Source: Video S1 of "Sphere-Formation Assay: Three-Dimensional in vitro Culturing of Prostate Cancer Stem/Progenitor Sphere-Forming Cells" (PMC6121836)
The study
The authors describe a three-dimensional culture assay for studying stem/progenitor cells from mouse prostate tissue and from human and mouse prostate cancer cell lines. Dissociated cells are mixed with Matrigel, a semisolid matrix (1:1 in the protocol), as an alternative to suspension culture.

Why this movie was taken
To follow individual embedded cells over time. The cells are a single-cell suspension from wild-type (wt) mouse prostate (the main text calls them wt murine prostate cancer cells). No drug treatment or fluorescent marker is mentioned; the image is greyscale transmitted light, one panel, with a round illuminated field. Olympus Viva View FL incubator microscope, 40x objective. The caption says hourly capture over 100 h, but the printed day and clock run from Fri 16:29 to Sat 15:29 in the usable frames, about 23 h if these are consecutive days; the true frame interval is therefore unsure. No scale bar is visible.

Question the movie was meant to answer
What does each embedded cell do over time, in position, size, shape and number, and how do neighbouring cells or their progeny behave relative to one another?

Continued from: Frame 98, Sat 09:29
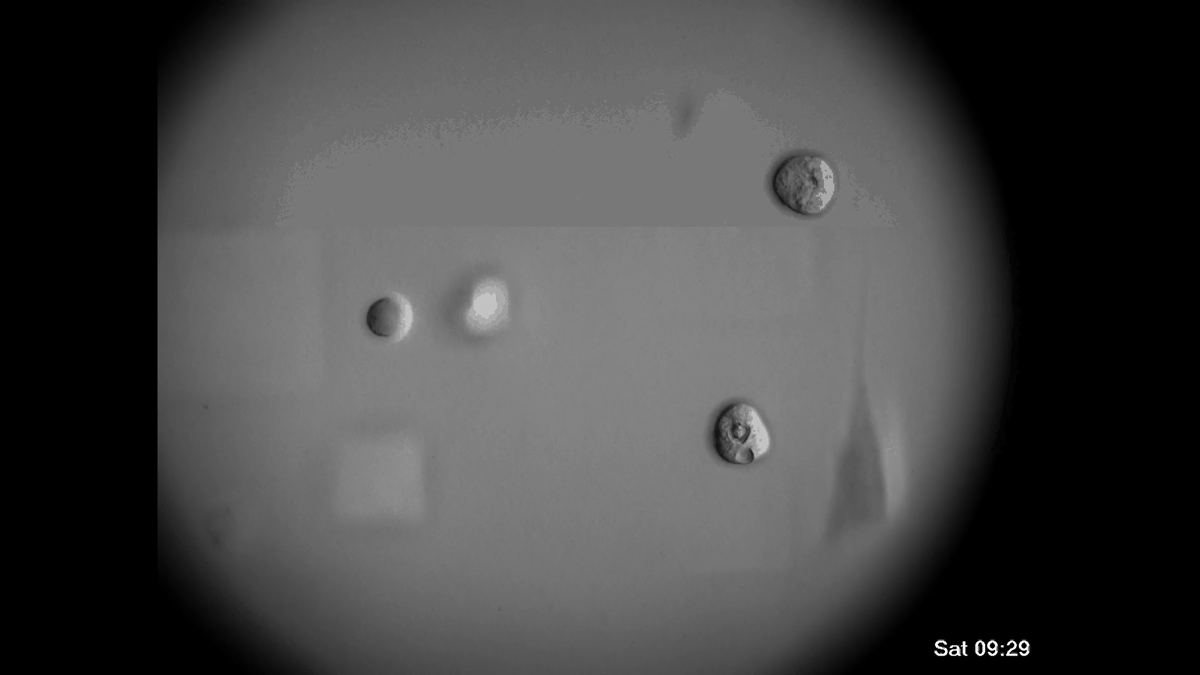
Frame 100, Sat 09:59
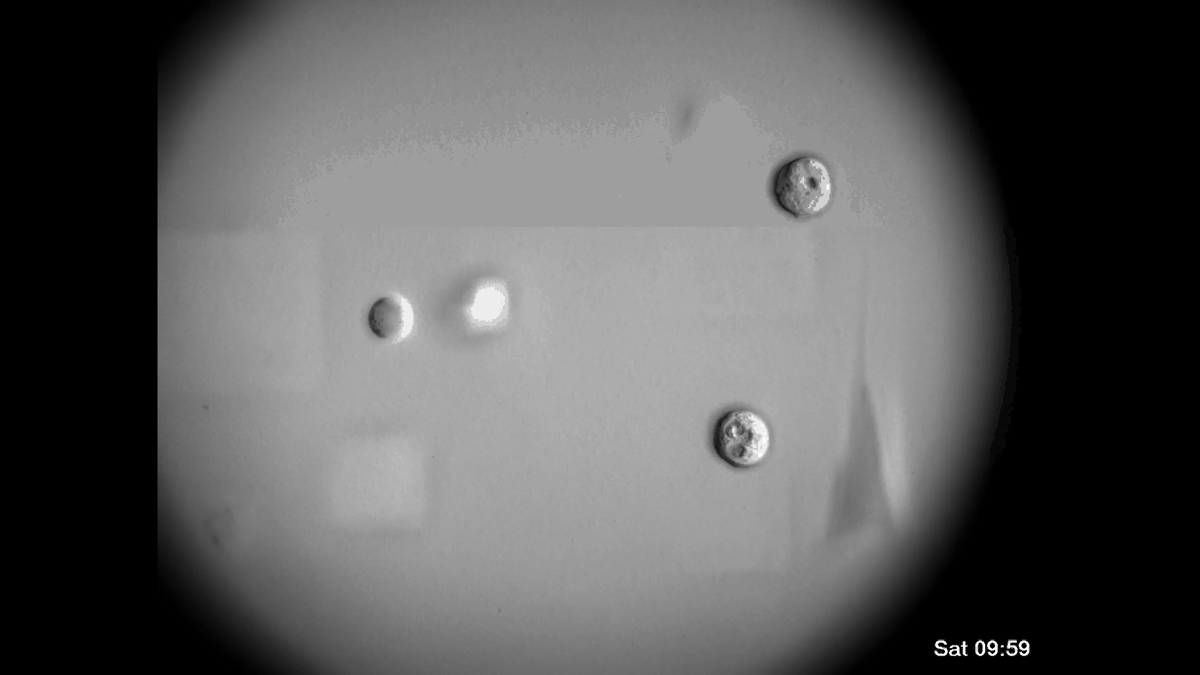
The granular cell has pulled in its bulge within this half hour and is again almost a perfect sphere, probably because actin and myosin have rebuilt the cortex under the bleb. Its interior reorganises too: the ring-like compartment now lies nearer the edge, the compartment that touched the membrane sits further inside, and coarse granules fill the formerly clear bulge. This supports ongoing membrane traffic and cytoplasmic flow, with no sign of rupture.

The spindle cell pushes its far corner back out, so its broad edge widens and both corners are sharp. That undercuts my reading that one arm was favoured: the front probably still tests two adhesion sites, while the long thread at the opposite pole persists and the cell does not travel.

The inclusion-bearing cell becomes slightly narrower and shows a small, sharply bounded dark spot, possibly a new vacuole like the one that preceded the granular cell's large compartment. No cell divides or makes contact.

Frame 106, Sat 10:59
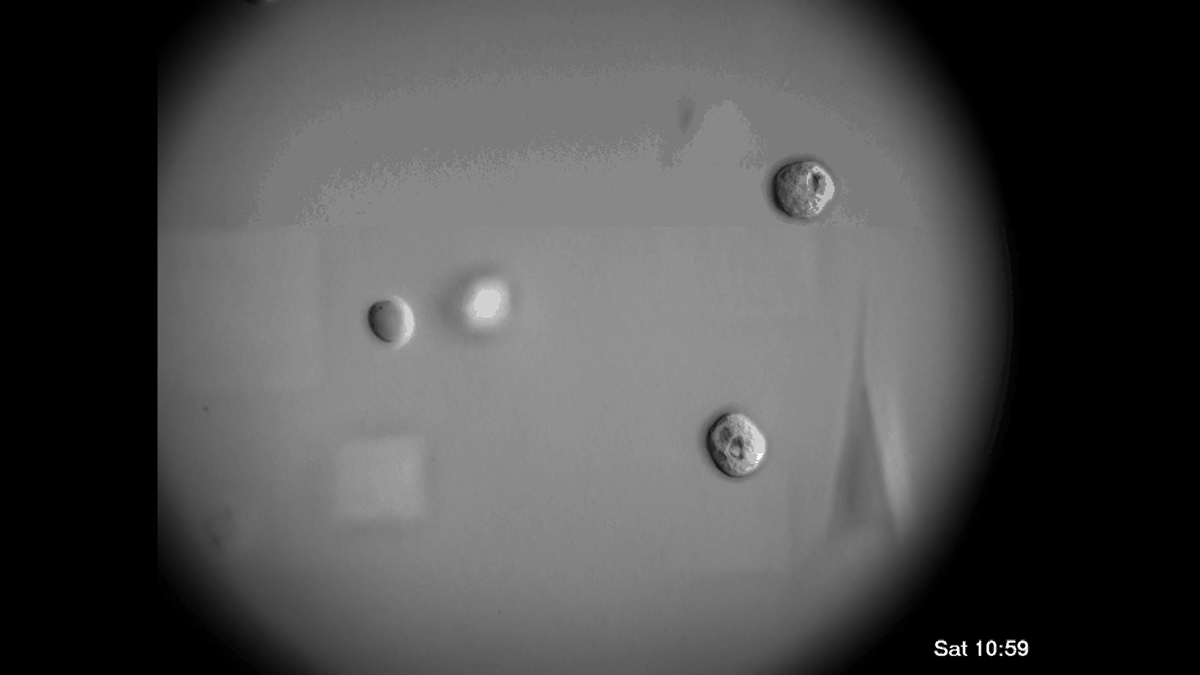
The granular cell keeps rebuilding its internal compartments while its cortex relaxes from the near-perfect sphere. By 10:29 its two separate compartments give way to one irregular central area, and by 10:59 a ring-bounded profile lies near the centre, with a second dark compartment beside it, in a slightly larger, obliquely oval cell. Vacuole fusion and fission with cytoplasmic flow could do this, as could rotation of the cell or a nucleus coming into focus. Its small shift away from the spindle cell is partly shared drift.

The inclusion-bearing cell keeps its dark compartment in the same part of the cell and at nearly the same size, about a fifth of the cell's width. It is stretched into a narrower, elongated profile by 10:59, beside a smooth new bulge that is probably a bleb. Its persistence over an hour strengthens the vacuole reading, and its change of shape suggests that the deforming cytoplasm squeezes or turns it.

The spindle cell smooths the shoulder on its flank and thickens the base of its thread while both front corners stay put. Cytoplasm has probably flowed back toward the rear, so its adhesions hold without travel. The small smooth cell becomes slightly oval. No cell divides or makes contact.

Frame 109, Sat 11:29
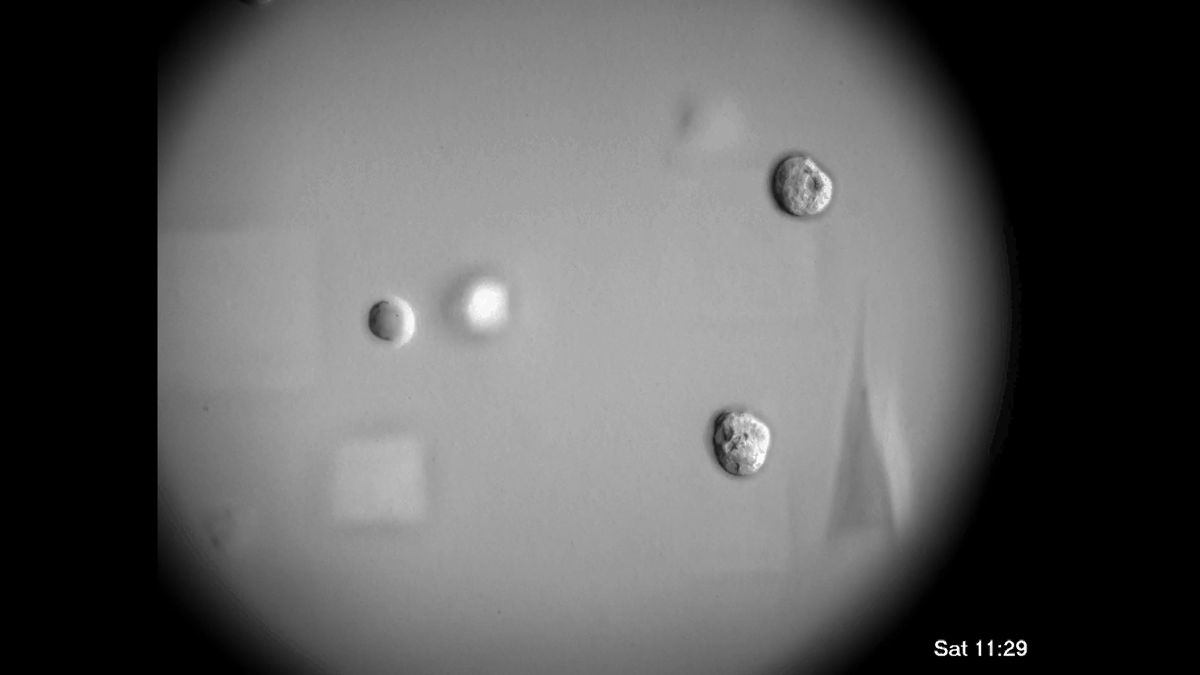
The granular cell is contracting unevenly and breaking up its central compartment. Its smooth oval outline becomes lumpy and angular, and the ring-bounded profile gives way to several small dark spots, with a clearer compartment near the edge facing away from the spindle cell. A nucleus would not normally break up this way outside mitosis, so the reversal favours vacuole remodelling, although cell rotation could also hide the ring. The brighter field sharpens the texture, but the outline itself has changed. The cell shifts back toward the spindle cell by under a tenth of its diameter, too little to call migration.

The inclusion-bearing cell loses its smooth bulge, leaving a flattened facet. Its elongated compartment becomes rounder and softer-edged without shrinking. Probably actomyosin has retracted the bleb and the vacuole relaxed as the cytoplasm around it was less squeezed.

The spindle cell regains a slight bend on its outer flank while its front corners and thread hold, so cytoplasm or tension shifts without travel. The small smooth cell rounds up again. No cell divides or makes contact.

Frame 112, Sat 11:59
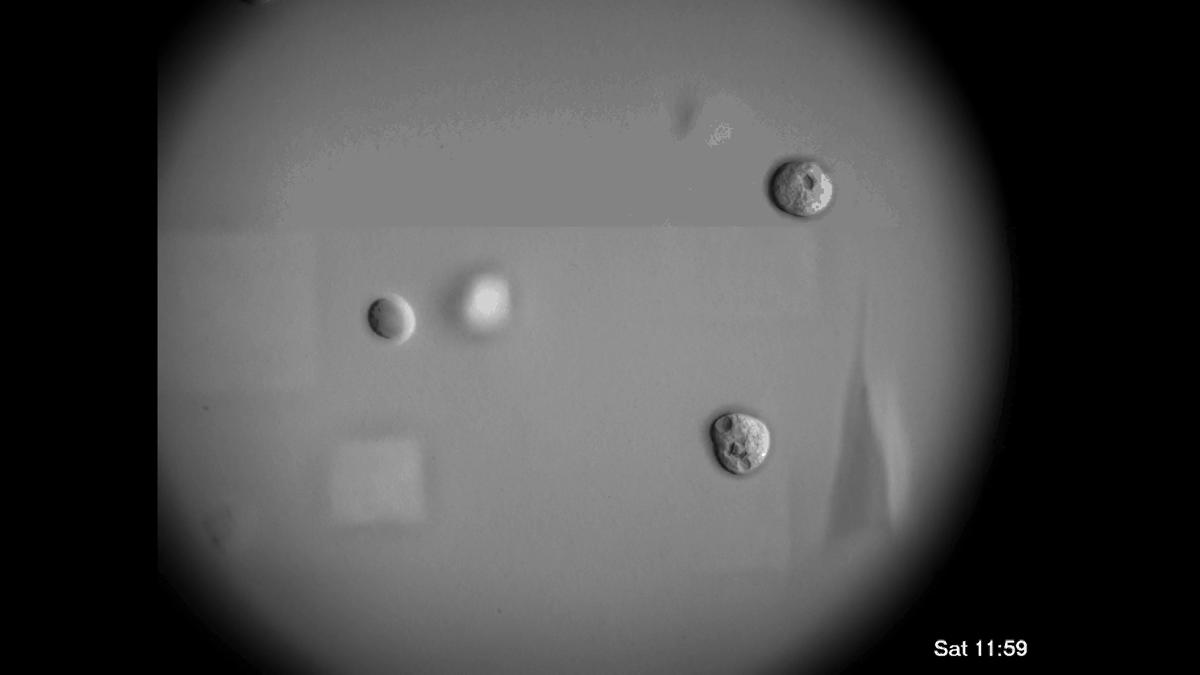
The granular cell relaxes its uneven contraction and becomes multi-vacuolated again. Its lumpy outline becomes smooth, and at least three bounded compartments stand out: a rounded one against the edge facing away from the spindle cell, an irregular dark one near the centre and another near the opposite end. Several separate spaces again favour vacuoles over a nucleus. Small vesicles have probably fused or swollen while cortical tension evened out, though rotation could also bring hidden ones into view.

The inclusion-bearing cell also rounds out its flattened facet. Its compartment keeps its size but gains a sharp outline and lies slightly nearer the cell's middle, so the same vacuole has probably persisted for about two hours and shifted with the cytoplasm or in focus.

The spindle cell draws in its far front corner slightly while the near corner and rear thread hold, tilting the broad edge. One adhesion may be weakening, but that corner has recovered before, and the dimmer field softens its edge. No cell divides or makes contact.

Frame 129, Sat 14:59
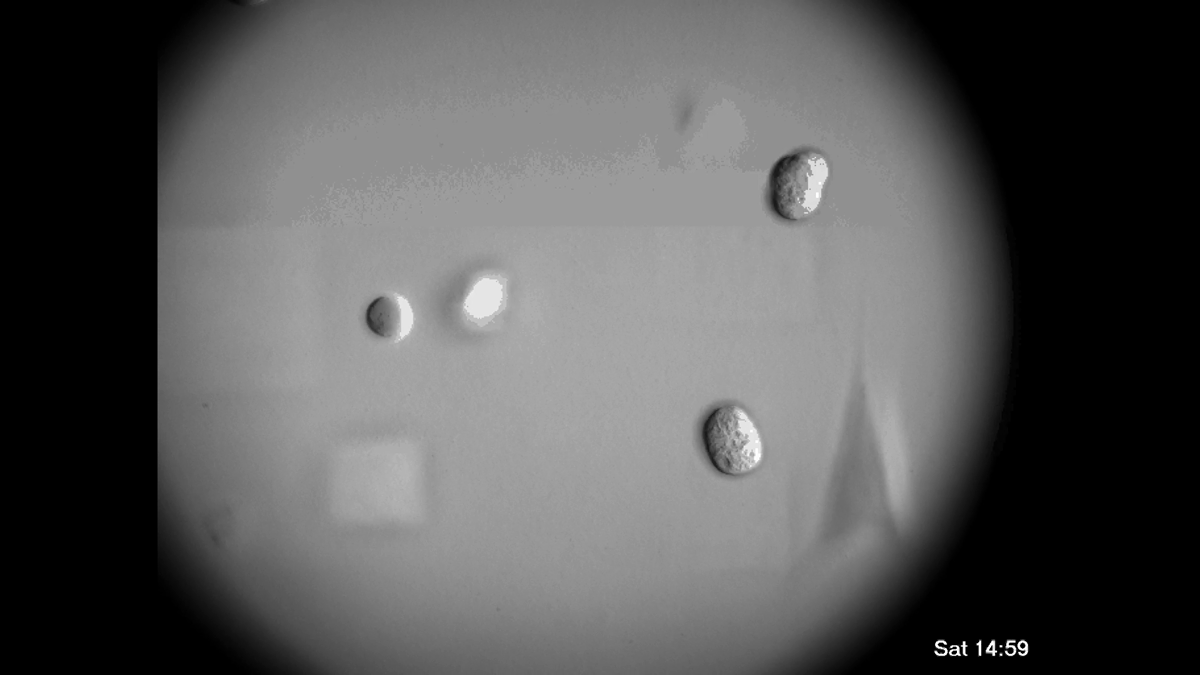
The two vacuolated cells lose their large, distinct compartments and lengthen without dividing. In the granular cell, a broad ring-bounded space at 12:29 gives way to small dark spots, then to coarse granules throughout by 13:59. The inclusion-bearing cell keeps its compartment until 12:59 and lacks it from 13:29. Probably the vacuoles shrank, split or emptied, although rotation could hide them; intact outlines argue against lysis.

The granular cell becomes a smooth oval about a tenth longer and slightly narrower, its long axis swinging obliquely and then upright, so uneven cortical tension or rotation is likely. The inclusion-bearing cell retracts a bleb between 12:29 and 12:59, elongates by 14:29, and is kidney-shaped by 14:59. Its notch is one-sided, so local cortical contraction fits better than a cleavage furrow, though early furrowing is not excluded.

The spindle cell re-extends its far front corner, so the adhesion I thought might be weakening was not lost. It still does not travel, and no cells meet.

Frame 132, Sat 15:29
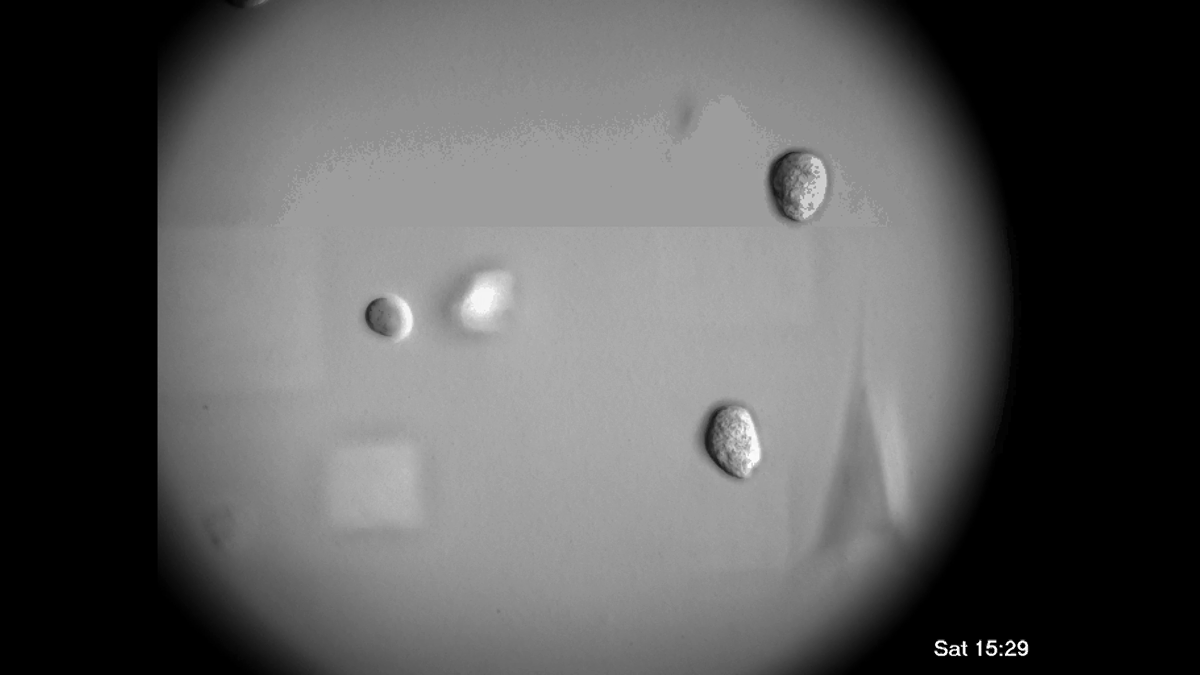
The inclusion-bearing cell loses its one-sided notch within this half hour and becomes a smooth egg shape with granules throughout. That makes early furrowing unlikely: the kidney shape was probably a local actomyosin contraction that relaxed, although rotation could also hide a notch.

The granular cell does the opposite. Its smooth oval becomes an angular teardrop, flattened on the side facing the spindle cell and tapered at one end, with finer, more even granules and no large compartment. Its cortex is probably tightening unevenly again. No anchored protrusion or net travel is seen, so this looks like shape cycling rather than polarised migration.

The small smooth cell becomes slightly oval, and its blurred neighbour looks more irregular, but neither resolves into two cells. The spindle cell holds its wedge and thread.

By the clock, after about 23 h these cells remain single and apart: they remodel actively, but no confirmed division, contact or sphere formation has occurred. Whether any could found a clone remains untested.

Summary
Dissociated prostate cells in Matrigel have lost their tissue contacts, and each must rebuild its cortex and matrix adhesions alone. From Fri 16:29 they stay separate but diverge. The spindle cell extends by 18:29, is bipolar by 20:29 and is longest near 22:29. It forks at one pole by Sat 01:59 and becomes a wedge with a trailing thread by 04:29. Its bulk ends about two round-cell diameters from its start; nearly all of this shift precedes 05:29. It then holds position, apart from a contraction at 07:59–08:29 that briefly costs it one front corner. Probably actin protrusion, integrin grip and myosin contraction drive this.

The granular and inclusion-bearing cells deform, bulge and recover in place, most strongly around Fri 21:29 and Sat 02:59. Both form bounded compartments, probably vacuoles: the granular cell from about 03:29, changing repeatedly until they are absent by 13:59; the inclusion-bearing cell has elongated dark ones on Friday evening and another that lasts from 09:59 to 12:59. The small smooth cell deforms at Fri 22:59 but otherwise stays nearly round. By 15:29 no cell has clearly divided or ruptured.

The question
The movie answers this partly. Position: the granular and inclusion-bearing cells remain near their starting places, while the spindle cell relocates its bulk (compare Fri 23:29 with Sat 06:29). Shape: cells change strongly but individually (Fri 16:29, Sat 06:29, Sat 15:29). Size: the two granule-rich cells end with larger profiles. Number: no division is confirmed, although the blurred neighbour of the smooth cell is unresolved. A dark body appears at the field edge by 10:59, so it is not evidence of progeny. Neighbours never meet, so merging versus clonal growth, and the behaviour of progeny, remain unanswered within these 23 clock hours. The recording's continuation, to Mon 12:59, still shows no clear division of the granular, inclusion-bearing or small smooth cell; the first two keep enlarging.

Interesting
1. The granular and inclusion-bearing cells build and lose large compartments without rupture (03:29–13:59). This could mean macropinocytosis or endolysosomal swelling; I am moderately sure they are vacuoles. In drug-treated cancer cells, endolysosomal vacuoles made by blocking PIKfyve and p38 are likewise reversible within hours (PMC10803372), but no drug is reported here. Fluorescent dextran, LAMP1 and nuclear labels, plus PIKfyve or macropinocytosis inhibitors, would test it.

2. The same two cells' profiles enlarge by at least two-thirds (granular) and about a half (inclusion-bearing) between Fri 16:29 and Sat 15:29, while the smooth cell gains only about a tenth. This could be growth before division, swelling or spreading; reorientation alone is less likely because the granular cell's gain is gradual. I am fairly sure of the larger area but unsure of volume or cause. Three-dimensional volume imaging with a FUCCI cell-cycle reporter and longer tracking would separate these.

3. Cells in the same gel either anchor and stretch or cycle through rounded shapes. This could reflect lineage (basal, luminal or stromal), local matrix or an underlying rigid surface. I am sure of the difference, not its cause. Keratin 5/8 and vimentin staining, integrin blocking and depth-resolved imaging, followed by clone tracking, would test it.

